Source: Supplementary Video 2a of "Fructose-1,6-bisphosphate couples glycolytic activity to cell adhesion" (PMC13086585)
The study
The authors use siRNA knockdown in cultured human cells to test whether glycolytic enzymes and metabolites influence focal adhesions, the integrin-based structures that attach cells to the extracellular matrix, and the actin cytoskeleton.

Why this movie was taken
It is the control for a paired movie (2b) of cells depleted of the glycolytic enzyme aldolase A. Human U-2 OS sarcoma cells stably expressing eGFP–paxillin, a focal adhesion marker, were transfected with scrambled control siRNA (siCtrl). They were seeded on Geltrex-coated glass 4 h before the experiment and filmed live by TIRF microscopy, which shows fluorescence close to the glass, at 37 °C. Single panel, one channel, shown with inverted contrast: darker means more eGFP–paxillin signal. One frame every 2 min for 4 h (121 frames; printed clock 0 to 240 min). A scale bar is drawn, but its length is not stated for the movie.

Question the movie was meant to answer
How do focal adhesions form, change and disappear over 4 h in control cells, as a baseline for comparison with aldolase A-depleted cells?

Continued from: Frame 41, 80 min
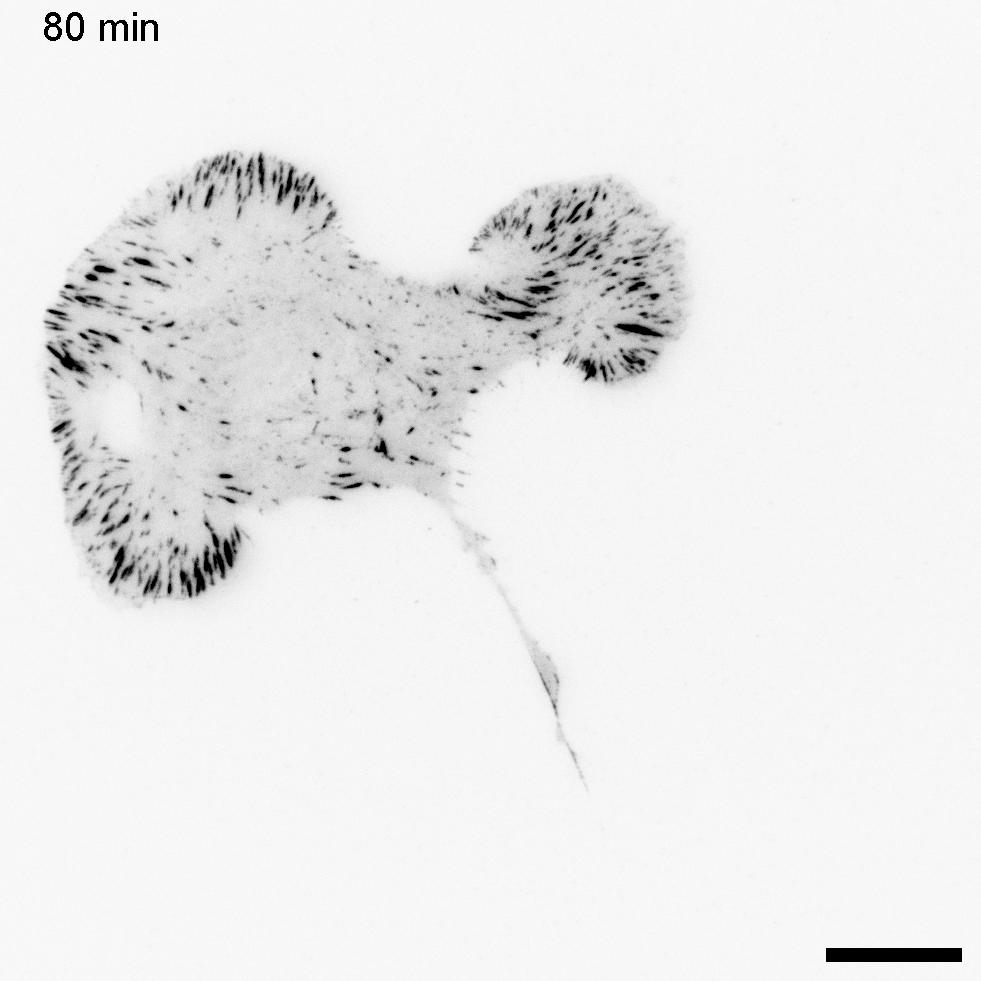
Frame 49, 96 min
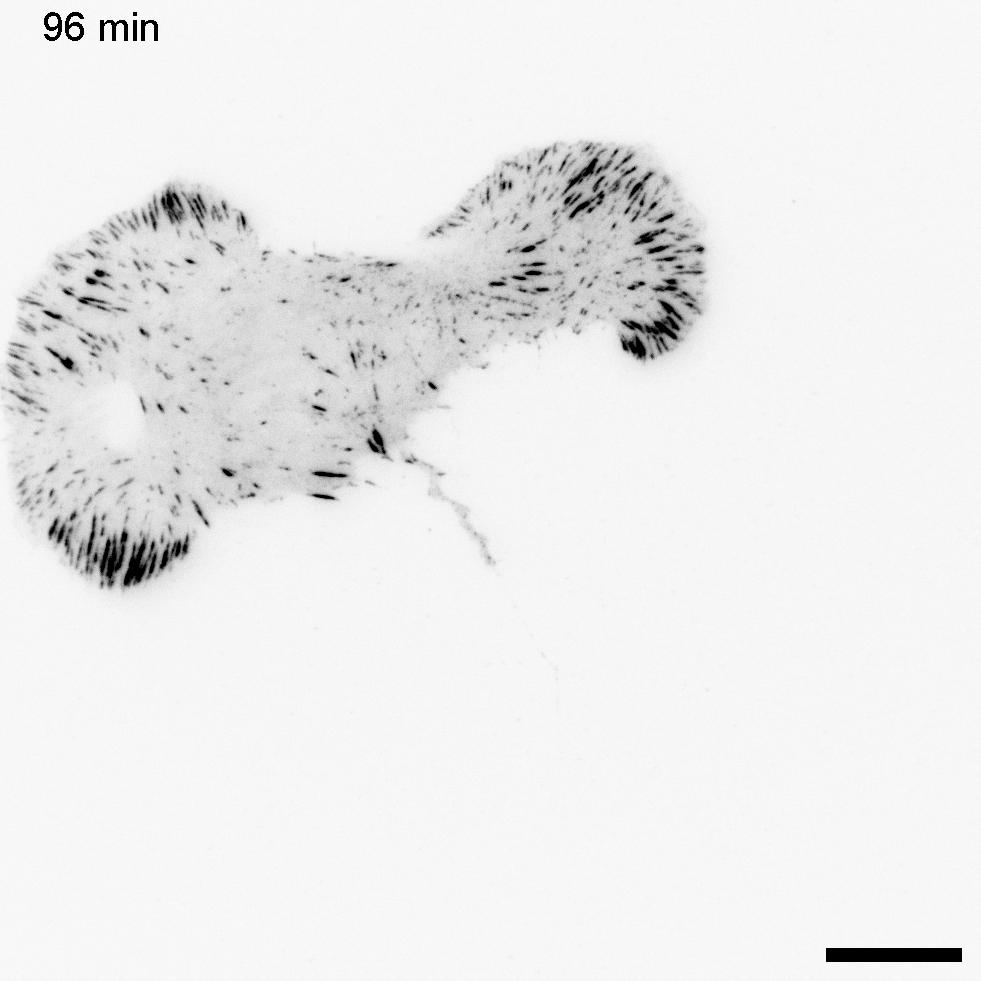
The cell is stretching itself between two ends that both protrude, so the polarity contest remains unresolved. The former tail's stalled outer margin advances again, mostly from 82 to 90 min, when it reaches the edge of the field; it lines itself with fine new radial plaques while older ones lie farther behind the edge. Its two flanks draw in, and plaques at the lower flank crowd into a thick band. The upper lobe also advances as its inner lower corner retracts, and the dense plaques in its neck disperse.

The trailing strand gives way while its anchor is still dissolving: from 80 to 88 min its body retreats by more than a scale-bar length, and the paxillin streak inside it shifts bodyward, breaks up and fades. Afterwards the stump kinks, as expected after losing tension, but hardly shortens, and a very thin thread still runs toward the old anchorage, so release is not complete. The plaque at its base thickens while the nearby body edge retracts, probably because it now bears more actomyosin load, though paxillin does not measure force.

Along the concave margin, edge-parallel plaques reappear by 94–96 min, so any contractile bundle there was probably remodelled or rebuilt rather than permanently lost.

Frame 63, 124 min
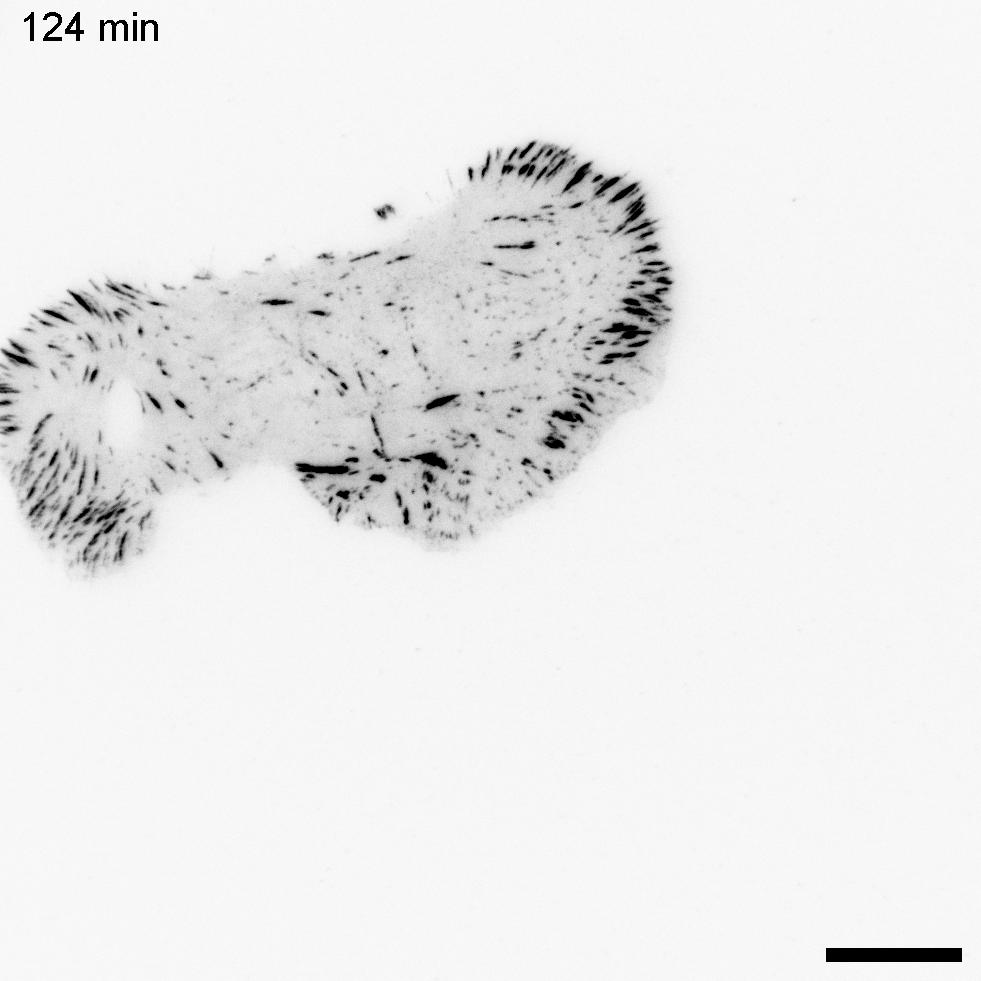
The contest now tilts back toward the old front: the migration that followed the polarity reversal, which had carried the cell's centre more than half a cell width before stalling, begins to be undone. The upper lobe first broadens along its upper flank, then a finely adhered lamella erupts from the concave edge below it at about 114 min. Within six minutes it bridges the lobe and the lower body, and by 124 min it bulges beyond the old margin with maturing plaques. Renewed Arp2/3-driven actin assembly, perhaps after local contractile tension eased, is a plausible cause, but neither is imaged. The remaining trailing strand shortens, then disappears as the lamella spreads over its base; some former edge plaques persist beneath the cell, while the base plaque thins.

Protrusion elsewhere gives way. The former tail's upper lamella loses its dense plaques and retracts, and its lower-flank cluster disperses. After 114 min the upper lobe's upper flank also withdraws, leaving a paxillin-rich patch stranded beyond the edge by 124 min. Adhesion there has outlasted retraction, either on membrane torn from the cell or at the end of a tether too thin or too high above the glass to see.

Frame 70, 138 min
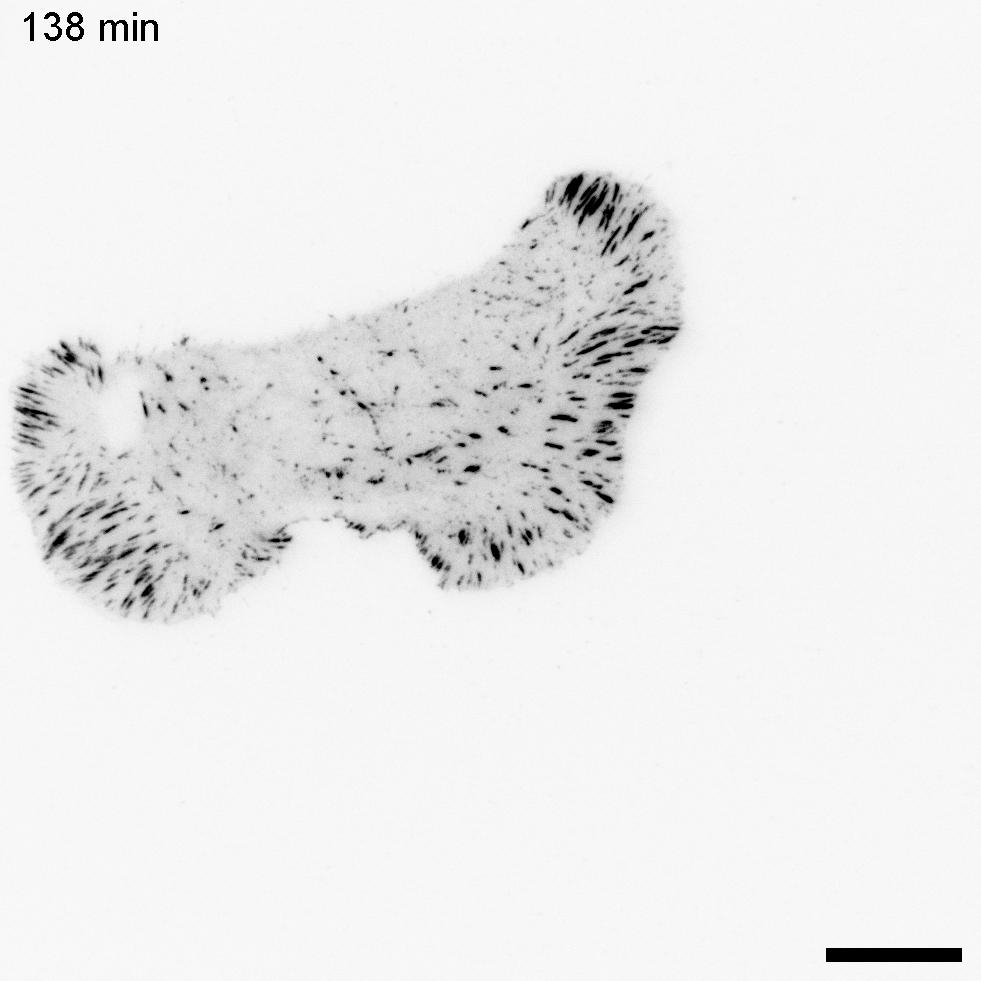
The cell now moves broadside: both ends protrude along its lower flank while its upper flank retracts, so my idea that the old front was winning needs revising. The former tail sweeps a finely adhered lamella downward and along the body, mostly from 128 to 134 min, and lines it with radial plaques. The newer lamella beneath the old front also advances, but its inner side turns ragged at 128 min and draws back, leaving a concave margin between two protrusions.

Along the upper flank, edge plaques disappear and the lobe narrows to a tip where survivors crowd together, probably under concentrated tension. The stranded patch resolves into two plaques at 126 min, and by 128 min only a thin fibre from the cell edge reaches that spot, so it was probably tethered by a retraction fibre rather than torn off. On the outer side, the margin below the upper lobe turns inward, and long plaques converge on the corner above it.

Under the body, the former base plaque and other thick anchors shrink and fragment, so adhesions left behind the new margins turn over as the cell shifts.

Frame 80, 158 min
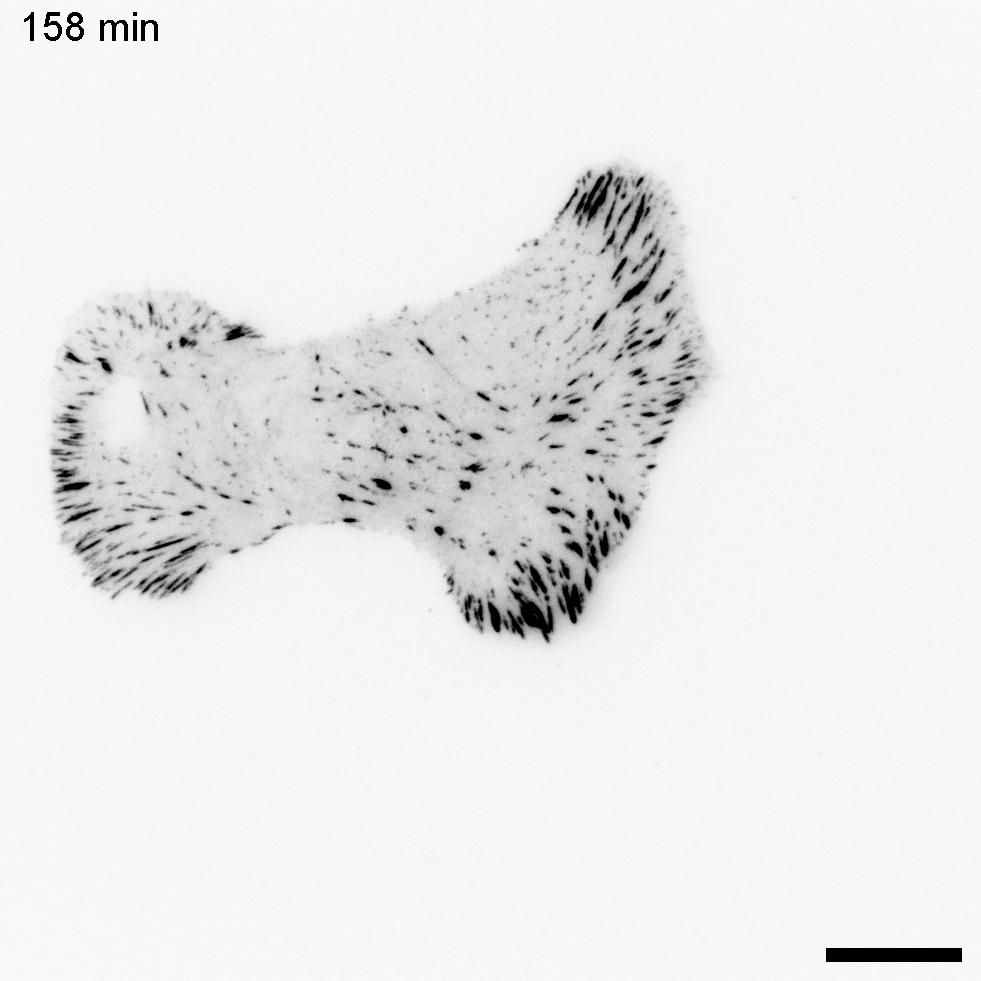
The cell drops its broadside movement and spreads outward at the old front again, so the downward shift in my last note was transient. The concave margin below the upper lobe first straightens, then from about 148 min pushes out a thin lamella ahead of its plaques. By 158 min it bulges beyond the former corner, where the converging long plaques have dispersed into shorter radial ones. The lower lamella also extends, and its tip plaques thicken and crowd together, probably maturing under tension as protrusion becomes concentrated there.

At the former tail, the outer and lower margins withdraw, and the inner plaque cluster disappears. The upper flank retracts enough by 148 min to open the enclosed gap into a notch. From 152 min a new lamella grows from the body side, bridges the notch and fills with fine adhesions. Plaques beside the gap barely move throughout, so anchorage persists while the nearby edge reverses. Under the body, a long streak dissolves after 152 min while other plaques thicken.

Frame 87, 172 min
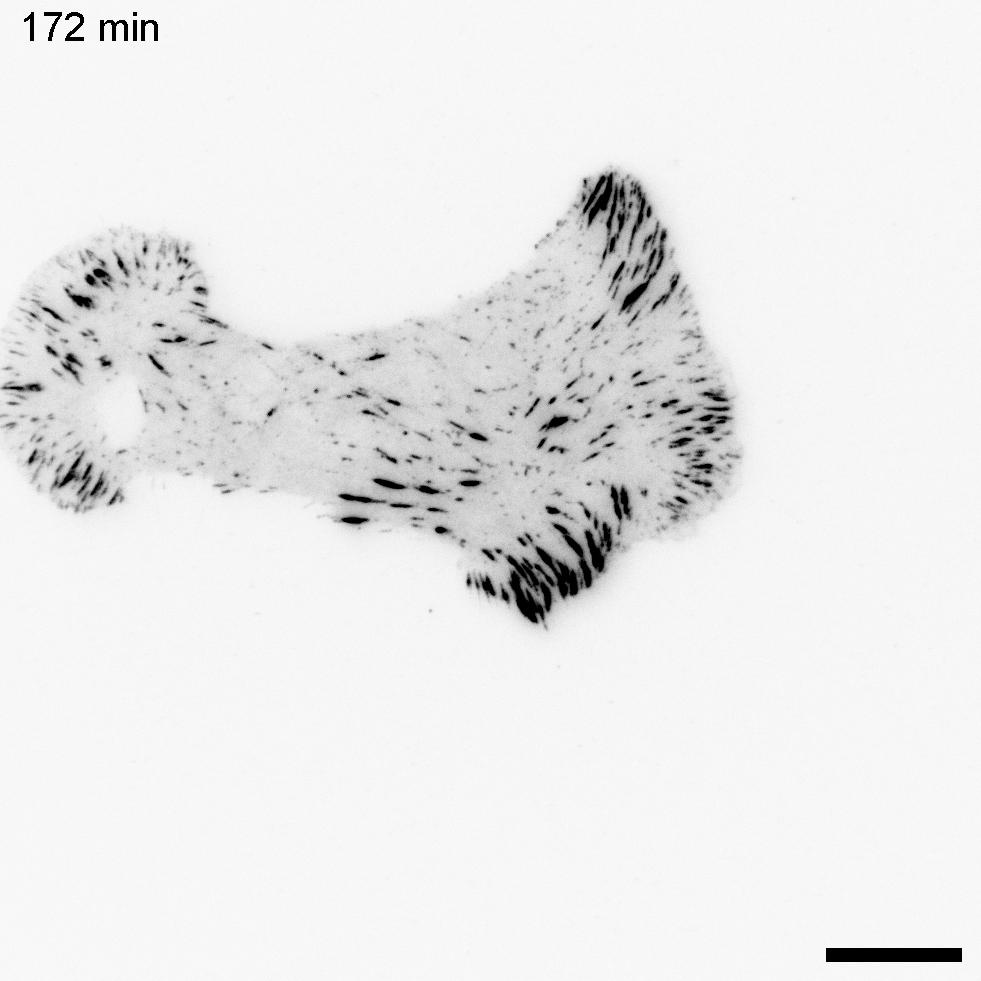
The cell pulls itself out between two protruding ends again, so the former tail's withdrawal in my last note was only partial. Its upper flank advances steadily and its outer margin turns outward from about 160 min, passing out of the field by about 168 min; both lay down fresh radial adhesions, with thicker plaques left well behind the edge. Its lower flank retracts over the same minutes and loses most of its long plaques, so this end swings sideways around the enclosed gap, which barely moves.

At the old front, a thin, almost adhesion-free lamella appears between the outer corner and the lower lobe at 162–164 min. Fine plaques then fill it and strengthen by 172 min, protrusion preceding adhesion as expected for Rac- and Arp2/3-driven growth, though neither is imaged. The upper lobe narrows as its outer flank draws in, and the lower lobe's plaques lengthen.

Under the lower body, plaques elongate along the axis joining both ends, probably because stress fibres there bear more tension as the cell stretches.

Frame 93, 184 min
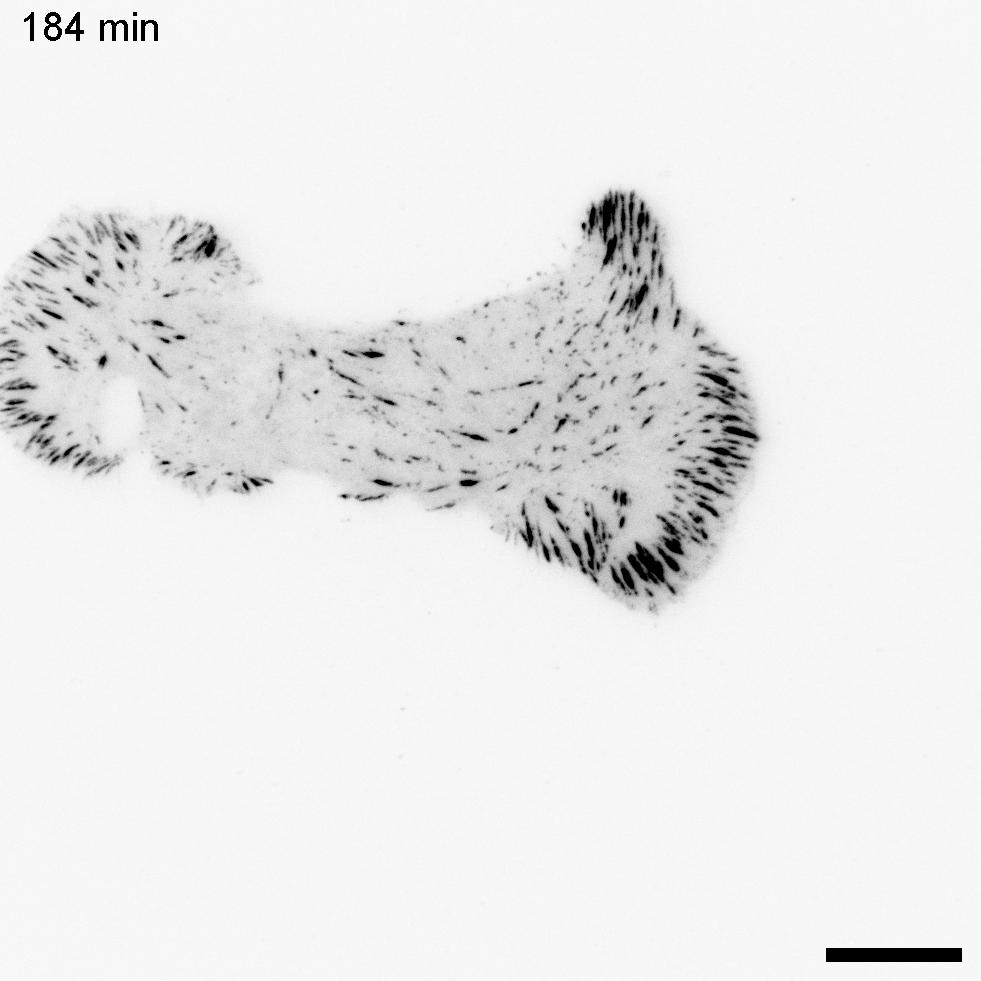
The cell moves the lower corner of its old front by building a new adhesion array beside the old one and then dismantling the old. The lamella between the outer corner and lower lobe spreads downward, nearly adhesion-free at its advancing part at 174–176 min. Radial plaques fill it by 178 min and thicken into a continuous arc by 184 min, with a thin rim already beyond them. The lower lobe's tip withdraws first, yet its dense plaques largely last until 178 min before thinning and dispersing. Traction probably shifts to the new array, though paxillin cannot show that. A plaque group between the arrays stays in place while shrinking.

The upper lobe narrows into a knob of crowded, parallel plaques as its flank turns concave, probably reflecting retraction against strong anchorage. The former tail advances on its upper flank and retracts below, while a small adhesive lamella appears beside the enclosed gap. Long plaques along the lower body shrink as that margin recedes, so their earlier elongation was temporary.

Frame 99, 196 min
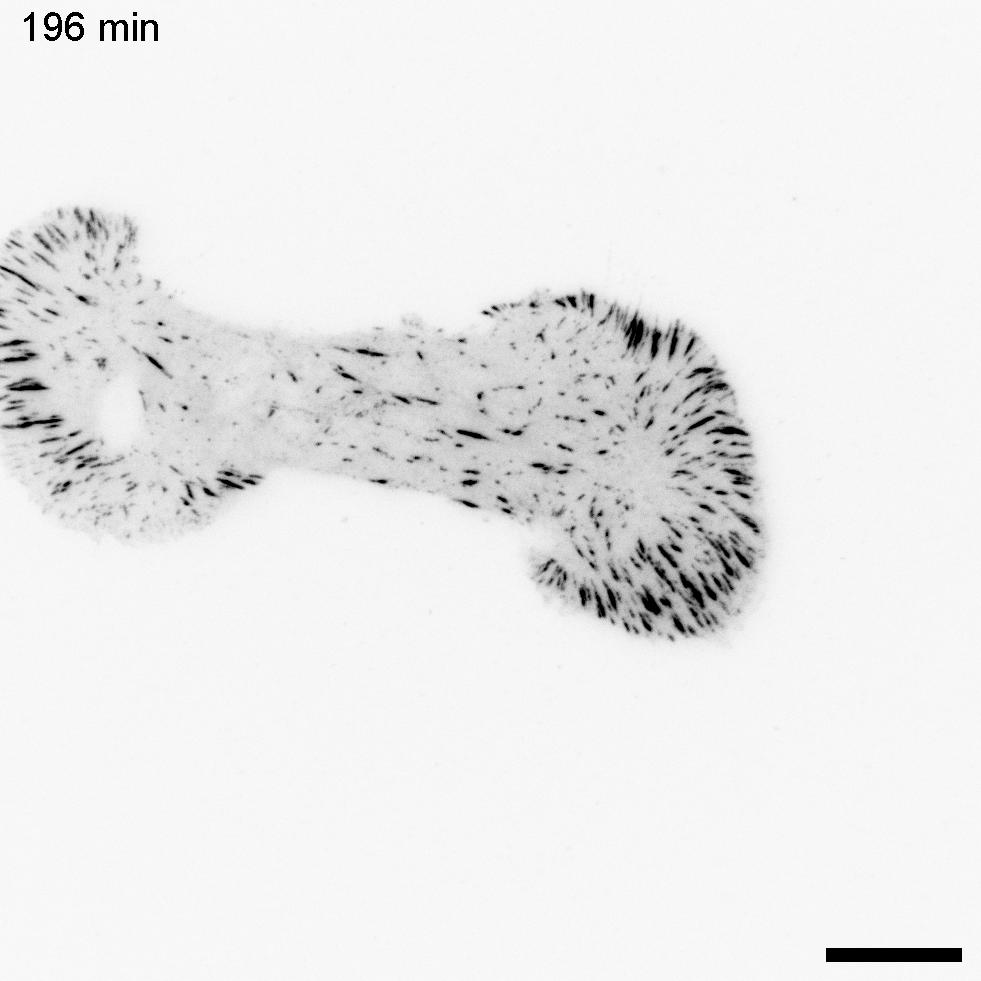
The cell merges its old front into one continuous convex end by pulling in the knob-like upper lobe. Its crowded plaques hold at first, then retreat with the edge, mostly from 188 to 194 min, leaving fine retraction fibres beyond them. Dense anchorage therefore slowed withdrawal at most; the plaques probably slid inward, or disassembled outside while reassembling inside, under actomyosin pull. From 192 min the adjacent body-side margin bulges out and gains edge plaques, so retraction and protrusion sit side by side.

The lower corner finishes its switch: the remaining older plaques on the body side disperse as a lamella advances and fills with radial adhesions, then hooks back toward the body with a small new fan by 196 min.

The former tail reverses its swing. Its lower flank fills the notch that had almost cut into the enclosed gap by 186 min and later spreads downward, with faint new adhesions ahead of thicker ones. Its upper inner cluster thins and its corner retracts sharply after 194 min.

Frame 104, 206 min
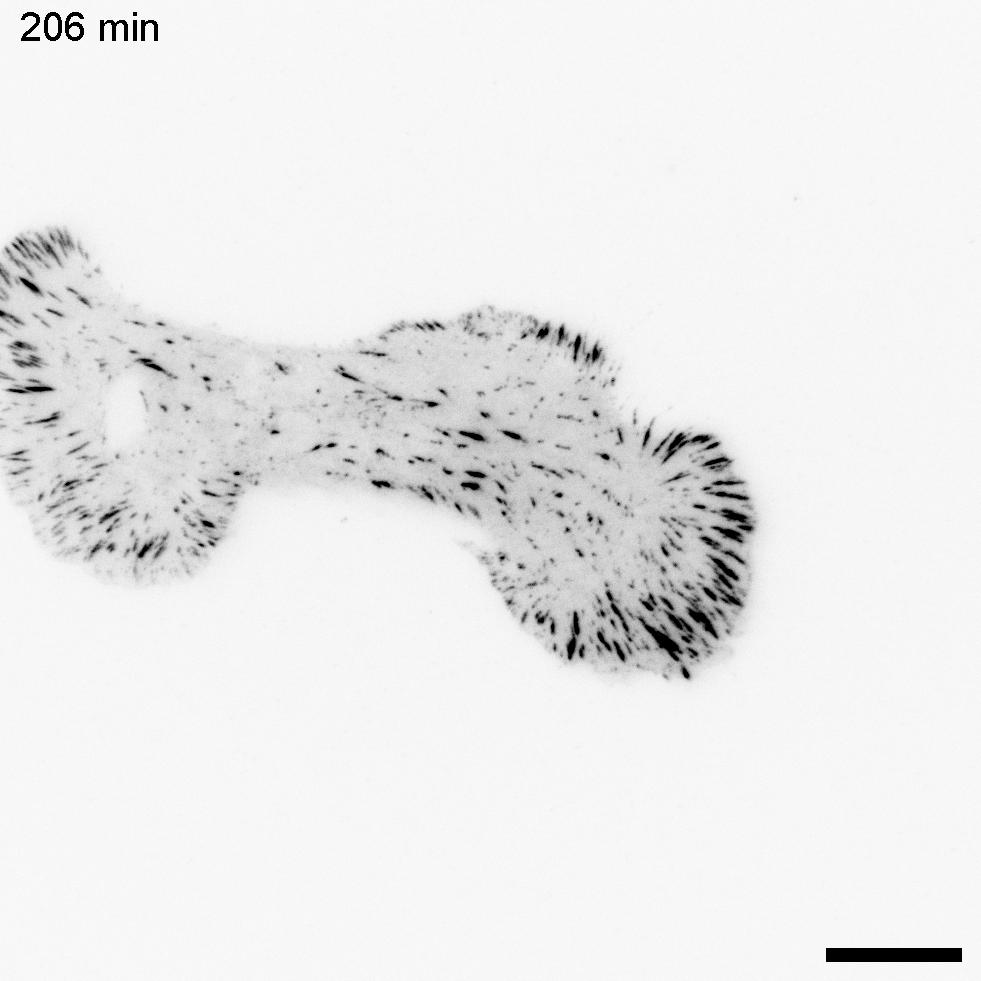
The cell splits its old front in two by retracting the margin between the upper shoulder and the outer adhesion array, so the continuous end in my last note was short-lived. A cleft appears there at 198 min and deepens, leaving fine retraction fibres. Plaques on the shoulder side crowd into a dense band by 202–204 min as that edge retreats toward the body, consistent with concentrated actomyosin pull. By 206 min they thin and separate. Meanwhile the small body-side protrusion enlarges, gains edge plaques by 204 min, and bridges the indentation beside the shoulder within two minutes, possibly redistributing load along one broader margin.

The lower corner's fan spreads toward the body, and a nearly adhesion-free rim at 200 min then fills with radial plaques. The outer edge hardly advances, its strong array persisting.

At the former tail, the upper corner narrows further while the lower flank keeps extending; its thick corner cluster disperses as radial adhesions strengthen behind the new edge.

